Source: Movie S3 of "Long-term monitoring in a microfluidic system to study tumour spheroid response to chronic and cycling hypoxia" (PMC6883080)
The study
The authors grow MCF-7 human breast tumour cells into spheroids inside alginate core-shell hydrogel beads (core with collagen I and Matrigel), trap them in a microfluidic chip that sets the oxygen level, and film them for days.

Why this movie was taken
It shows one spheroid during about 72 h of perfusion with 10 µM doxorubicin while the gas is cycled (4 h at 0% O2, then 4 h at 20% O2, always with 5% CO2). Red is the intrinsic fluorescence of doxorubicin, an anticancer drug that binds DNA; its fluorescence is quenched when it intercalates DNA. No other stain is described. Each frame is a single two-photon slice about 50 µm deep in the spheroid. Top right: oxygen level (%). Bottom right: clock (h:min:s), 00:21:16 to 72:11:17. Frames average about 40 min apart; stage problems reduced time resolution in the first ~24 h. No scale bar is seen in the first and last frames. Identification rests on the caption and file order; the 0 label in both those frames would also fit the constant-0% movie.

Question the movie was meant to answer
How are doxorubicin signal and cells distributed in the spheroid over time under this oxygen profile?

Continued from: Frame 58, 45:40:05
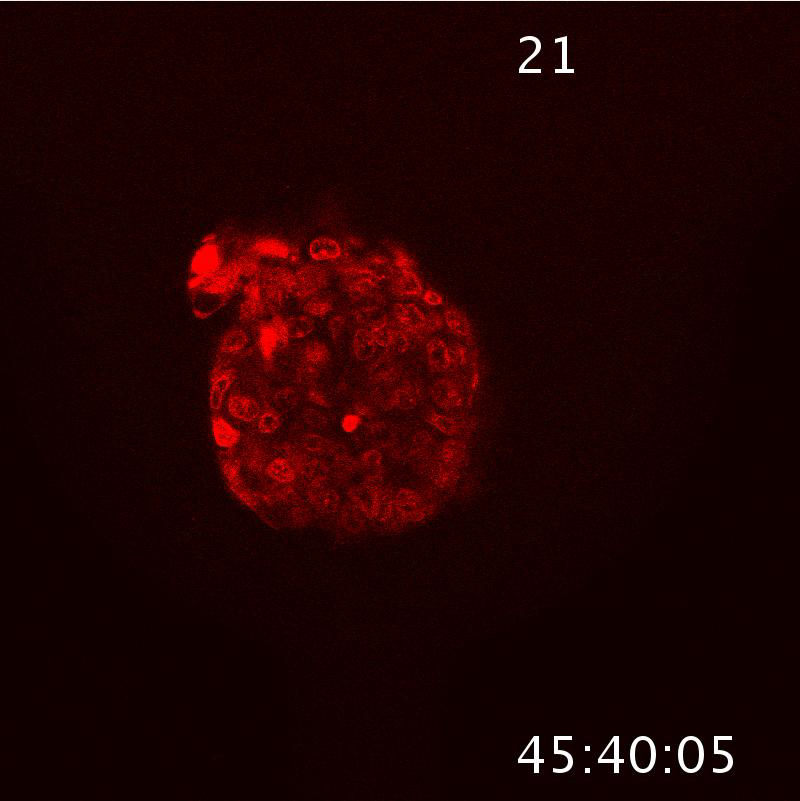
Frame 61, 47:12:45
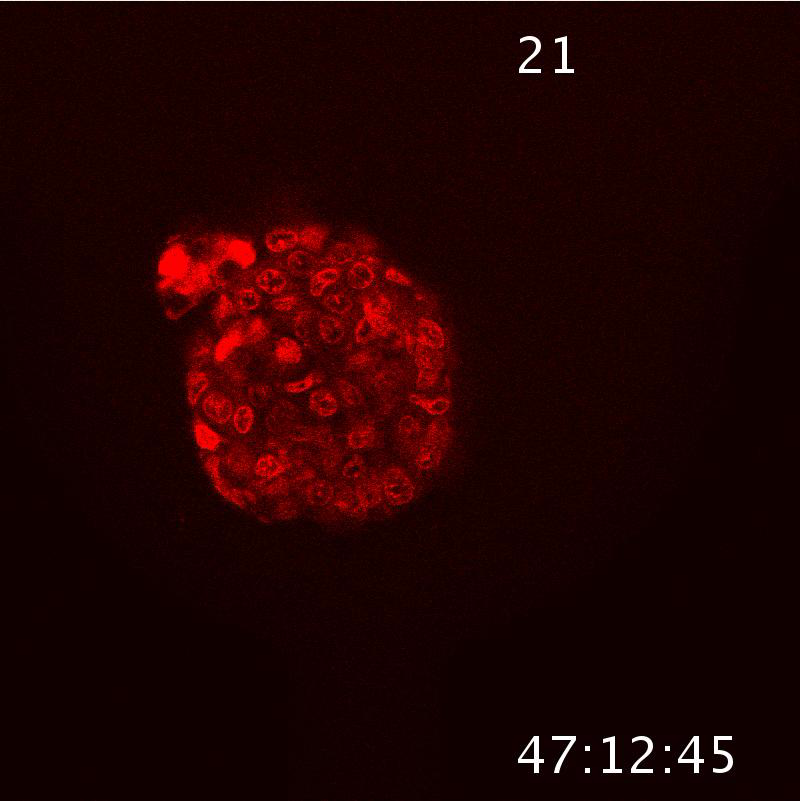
The tumour cells keep their doxorubicin through roughly three hours at 21% oxygen, and drug-bearing cells now stand out deep inside the spheroid as well as at its surface. Crisp rings around mottled interiors appear in the upper interior and near the centre by 46:41 and remain. Some are oval, others flattened or kidney-shaped, with dimmer space between many of them, which fits drug at the rims of deformed nuclei and quenching on DNA inside. The left-flank cells stay recognisable while interior neighbours change, so continued rotation or tilt probably revealed these cells, rather than sudden uptake.

One cell beside the filled upper-left body goes from hazy at 45:40 to evenly filled by 46:41. It may be dying, or simply entering focus. The compact central body is gone by 46:10, too abruptly to separate drifting debris from a changed slice. In the side cluster, bright material now curves around a round dark space, perhaps a vacuole or an unlabelled cell. No widespread death follows reoxygenation.

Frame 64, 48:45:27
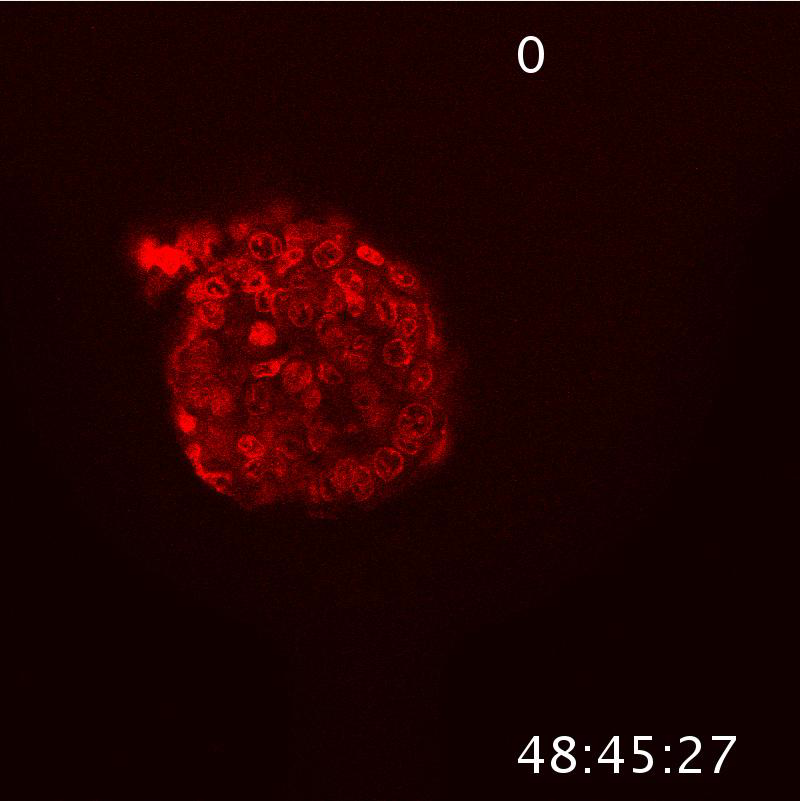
The spheroid stops shrinking and starts to swell again as the gas returns to 0%, between 47:43 and 48:14. Its section had lost about 4% since 45:09, is about 3% larger at the first 0% frame and 4% larger by 48:45. The cells keep their doxorubicin, so the switch changes tissue volume within half an hour but triggers no rapid efflux or death. Most of the turnover in visible cells falls before or across the switch: the spheroid is still shifting in its trap, and the right flank goes hazy at 47:43, still at 21%, then resolves into a different row of cells, pointing to further rotation or a depth shift.

Those cells show large, thin rings enclosing a dim interior with discrete spots, which strengthens the nuclear-rim reading. The spots may be nucleoli or infolded nuclear envelope. In cultured cells, doxorubicin arrest can enlarge nuclei, and hypoxic swelling might add to it, but slice level alone could make these look big.

The round body in the upper left interior stays evenly filled while its elongated neighbour fades from view, so I now favour a condensed, dying cell over a passing focus effect. A flattened cell on the upper right edge brightens from 47:43, before hypoxia returned, and may be following.

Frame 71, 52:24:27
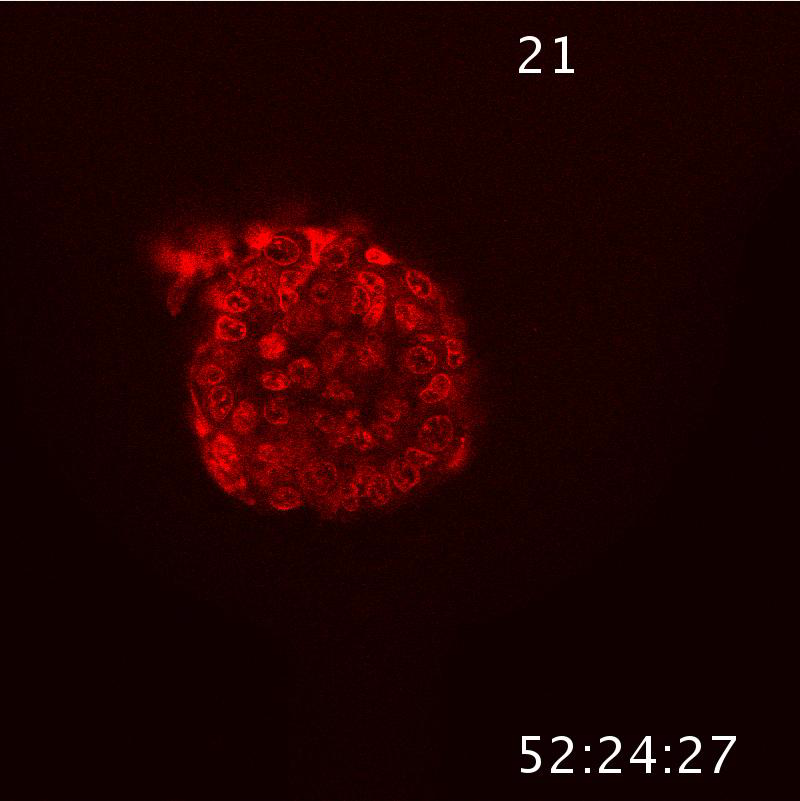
The spheroid swells through the 0% phase and contracts promptly when oxygen returns, while its cells keep their doxorubicin and their packing. The section is about 5% larger at 51:52 than at 48:45, with the gain slowing after the first hour and a half. It then loses about 3% by 52:24, the first frame at 21%, and its cells draw together by a matching amount. Recovery this fast means most cells can probably still restore their volume, so they are damaged but not yet dead. Stable hypoxic retention fits drug held by binding and trapping inside cells, though continued perfusion would also replace any that leaked out.

The round upper-left interior body stays evenly filled and lumpy for more than three hours, supporting a condensed, probably dead cell that neighbours have not cleared. A body just below it changes from a rectangular ring at 49:16 to a compact oval by 51:21, through either nuclear shrinkage or a new cut angle. The flattened upper-right edge cell stays bright but is not clearly condensing, so its death remains unproven.

Large spotted rings persist on the right flank, so enlarged nuclei remain plausible. Rings gradually resolve along the left flank while the side cluster blurs, suggesting slow tilt or depth drift. A bright wedge between upper cells appears only at 52:24.

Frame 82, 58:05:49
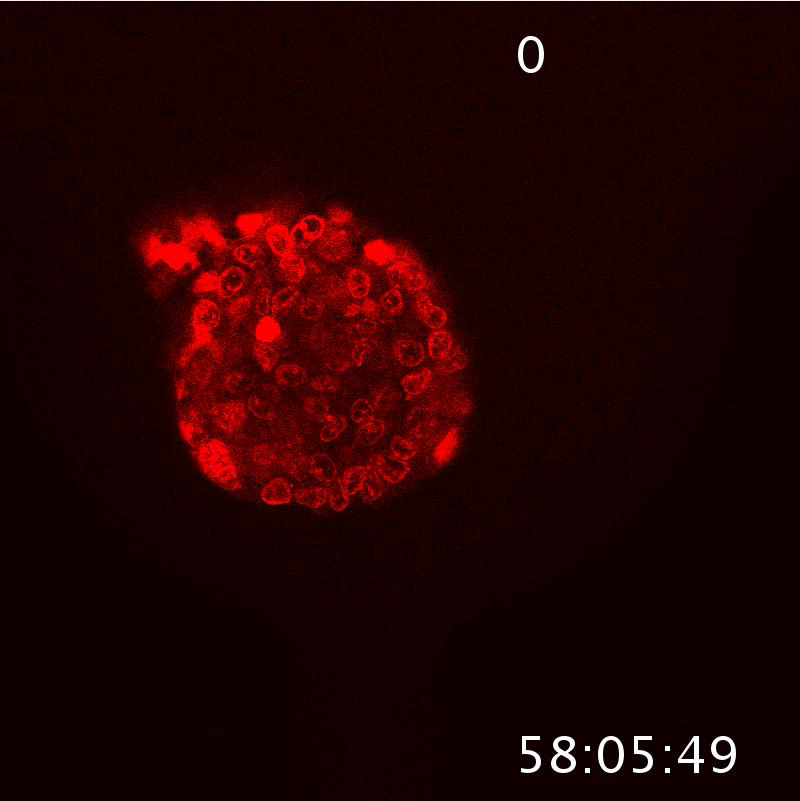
The spheroid finishes contracting at 21%, losing about 4.5% of its section by 53:27, and then swells about 9% between 55:31 and 58:05 as hypoxia returns. Against this reversible background its cells are diverging: most keep drug-outlined rings, while a few probable dead or dying cells become intensely filled with doxorubicin.

The round upper-left interior body softens and dims at 53:27 to 54:29, still at 21%, then brightens from 56:02 and is smooth and saturated by 58:05. Its position fits the same condensed cell, with lost membrane control exposing more drug-binding sites than quenching can hide. The flattened upper-right edge cell also fills and broadens, which suggests damage but not shrinkage. A large mottled cell at the lower left margin stays bright throughout. A body at the lower-right edge, hazy at 52:24 and out of view at 54:29, is back by 55:00 and intensifies from 56:02 to 57:34. Its return before the label reads 0% at 56:02, and the changing slice, argue against simply blaming hypoxia.

Left-flank rings blur while other rings sharpen centrally and on the right, so tilt probably adds to the brightening. The wedge between upper cells persists to 55:00, breaks up by 55:31 and then vanishes, perhaps by leaving the slice. Ring-bearing cells stay packed through two hours of renewed hypoxia, with no widespread drug loss or break-up.

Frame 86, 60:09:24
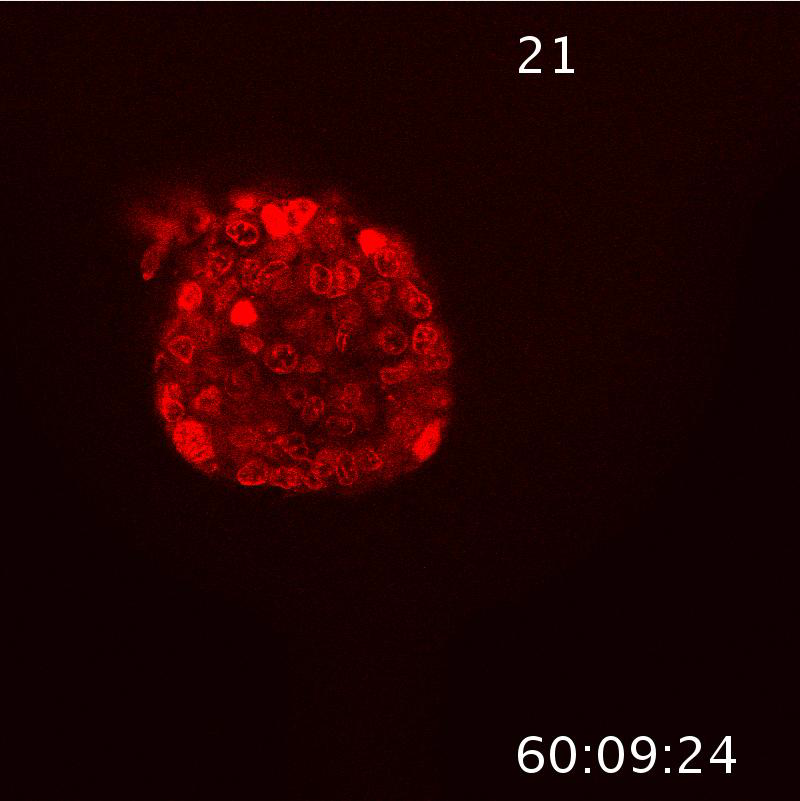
Two neighbouring cells at the top of the spheroid are filling with doxorubicin, probably as they lose viability. At 58:05 both were rings around dim interiors, the larger with sharp dark holes. The left one fills steadily through 59:07 and 59:38 and is saturated by 60:09, while the holes in its partner shrink and mostly close. A nearby upper-left cell keeps its dark-holed ring, so general brightening cannot explain this, although a local tilt could contribute. Drug saturating or losing its quenching DNA sites would give this appearance. The filling began at 0%, before the label reads 21% at 60:09, so reoxygenation did not start it.

A left-edge cell also goes from mottled ring to smaller, fuller body, perhaps condensing. The older filled bodies persist. The side cluster dims as an elongated body emerges below it and the lower rings lose definition, more likely a changed slice than drug loss. Most cells stay packed and drug-outlined across the hypoxic phase. The spheroid reaches the top of its swelling at 59:38 and loses about 2% of its section by the first 21% frame, so enough cells still regulate volume for the tissue to respond to oxygen.

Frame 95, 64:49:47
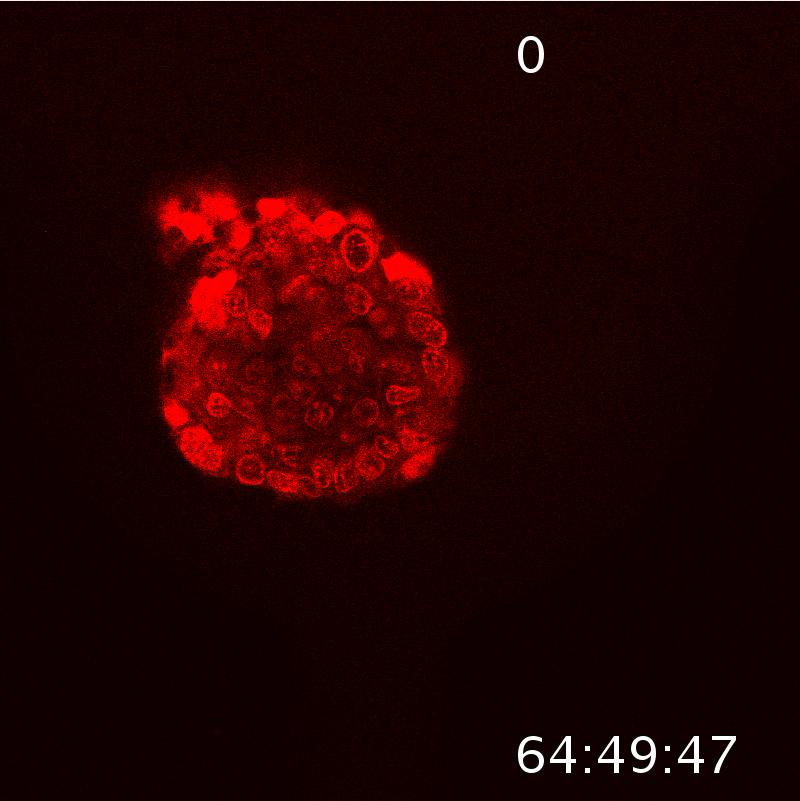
Drug-filled, probably dead or dying cells are gathering at the spheroid's margin, while most others keep doxorubicin-outlined nuclei. The round upper-left interior body moves outward by a nuclear width or more relative to a neighbouring ring-bearing cell from 59:38 to 61:42, then meets the left-edge filled cell across a darker ring-bearing one, and by 63:14 all three form one saturated mass. In-plane turning of the spheroid accounts for only part of this displacement. Living cells may be squeezing a corpse outward, as epithelia do in extrusion, but tilt or the tissue's contraction could also close the gap.

At the top, the partner cell's last dark holes fill by 62:43, completing the pair. A lower-left edge cell goes from patchy ring to compact, saturated body by 63:14. All this happened at 21%, before the label reads 0% at 64:18, so hypoxia's return did not trigger it; cumulative drug damage still fits better.

The side cluster brightens from 63:14 as its elongated neighbour fades, and a large spotted ring emerges near the top, so the slice is changing too. The centre still shows faint rings, with no break-up. The volume response is now smaller: the section loses about 3% from 60:09 to 62:13 and regains it by 64:49, perhaps because fewer living cells can swell and recover.

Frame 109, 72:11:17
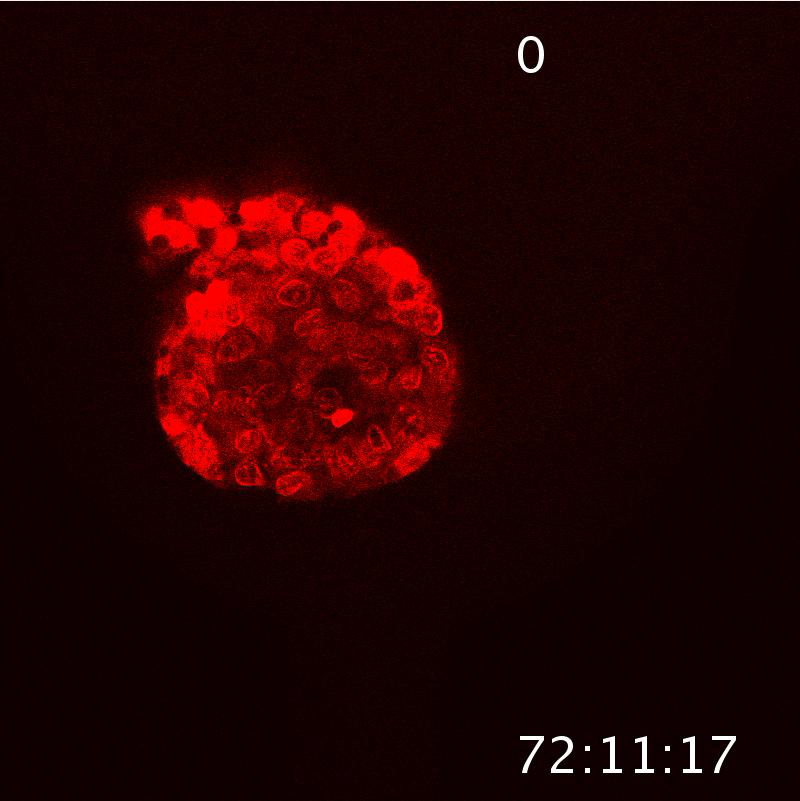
The spheroid ends three days of doxorubicin still coherent, with probable dead or dying cells concentrated at its margin and side cluster, and drug-outlined nuclei across much of the interior. The strongly filled share of the section has grown from about a tenth at 66 h to about a sixth. Along the top, filling spreads inward: the large spotted ring turns mottled by 67:27, still at 0%, and by 71:09 crowded bright cells occupy its place, though a changing slice contributes. Round, sharply edged unlabelled spaces now sit among the saturated cells, perhaps vacuoles, blebs or gaps left by dead cells. The three-cell mass stays saturated, without moving farther out, so extrusion gains no support.

Death probably also reaches the interior. A compact, filled body appears below the centre at 67:27, before reoxygenation, nearly vanishes at 69:34, then returns, bright, by 71:09. Such a reversal suits a condensed nucleus or debris crossing the focal plane. It now borders a small dark gap, possibly space left by a shrunken cell.

The tissue still swells about 3% at 0% by 67:27 and loses about 2.5% by 69:02, after the label returns to 21% at 67:59, against 12 to 17% swings around 30 h. This fading suggests fewer cells can still change volume. None of the switches brings abrupt drug loss, and cumulative exposure remains the simplest explanation for the filling.

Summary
MCF-7 cells form a vessel-free spheroid, so oxygen and doxorubicin must reach each cell by diffusion. At 00:21 the cells show only faint signal, probably mostly autofluorescence. By 1:38 drug fills the surrounding gel while the cell mass stays mostly dark; by 9:33 the cells outshine the gel. Median signal in the spheroid then keeps rising to the end, while the gel slowly dims. From 17:46 most sampled cells show thin rings around spotted interiors, probably nuclear rims enclosing DNA-quenched drug. Interior cells carry drug too, usually with weaker signal.

The spheroid swells whenever oxygen is removed and shrinks when it returns. From 25 h its section grows in every half-hour step at 0%; at 21% it falls first, then levels off or, late on, creeps up. Swings reach 12 to 17% of section area around 30 h and about 3% by 70 h, on top of a slow net enlargement. Energy-starved cells probably take up salt and water, then recover. This moves cells through the optical slice, as do rotation and depth drift, and explains much of the apparent turnover.

From about 28 h, scattered cells change from rings to evenly filled bodies, probably through membrane failure, chromatin condensation or saturation of DNA sites. By 58 to 65 h such cells gather along the top and margins, and by 72:11 strongly filled signal covers about a sixth of the section. The spheroid never breaks up. Oxygen switches bring no abrupt drug loss, and several cells begin filling before a switch.

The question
The movie answers this largely. Doxorubicin appears first in the gel (1:38), then in cells through much of the spheroid (9:33 to 14:45), then in interior cells (19:51, 45:09, 47:12). The final distribution is uneven: saturated cells occupy the upper margin and side cluster, while dimmer ring-bearing cells lie across much of the interior around a small dark gap (72:11). Cells stay packed, but the spacing between them breathes with the oxygen cycle. The study's single spheroids at constant 0% and constant 20% oxygen also fill progressively, with saturated cells prominent at their margins, and show little or no regular 8 h swelling rhythm. Cycling therefore seems to explain the rhythm but is not needed for the marginal filling. One spheroid per condition cannot reveal subtler effects on uptake or death. Quenching and light scatter prevent reading brightness as drug amount, drifting slices prevent tracking every cell, and no viability stain confirms death.

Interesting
Breathing spheroid: other spheroids of this study, filmed under oxygen cycling with no drug mentioned, also swell at 0%, so doxorubicin is probably not the cause. ATP depletion makes other cells take up sodium and water and swell (PMC3513597), so pump failure is a good candidate. I am confident of the swelling, moderately so of the mechanism. The shrinking swings may report the loss of living, volume-regulating cells, although a stiffer or differently cut tissue could also do it. An ATP reporter, a sodium-pump inhibitor and three-dimensional volumes would test this.

Nuclear rims and size: spotted rings, some large (52:24), may show drug at the nuclear envelope of enlarged, arrested nuclei. I am fairly confident of the rims but unsure of enlargement. A lamin marker, lifetime imaging and three-dimensional nuclear volumes would test both.

Uneven death: saturated cells sit beside ring-bearing neighbours, mainly at the margin (72:11). Exposed cells may receive more drug, or dividing cells may be more sensitive. I am moderately confident that filled cells are damaged, less so about the cause. A dead-cell dye, caspase reporter and cell-cycle reporter, in full stacks with drug-free controls, would separate these.

Fading surroundings: gel signal above background falls by roughly 40% between 17:46 and 72:11 while cells stay loaded, and it fades in both constant-oxygen movies too. Free drug may degrade in warm medium, supply may fall, or detection may drift, so the dose might not be constant; oxygen cycling is not the cause. Measuring drug in inflow and outflow, and in a cell-free bead, would test it.

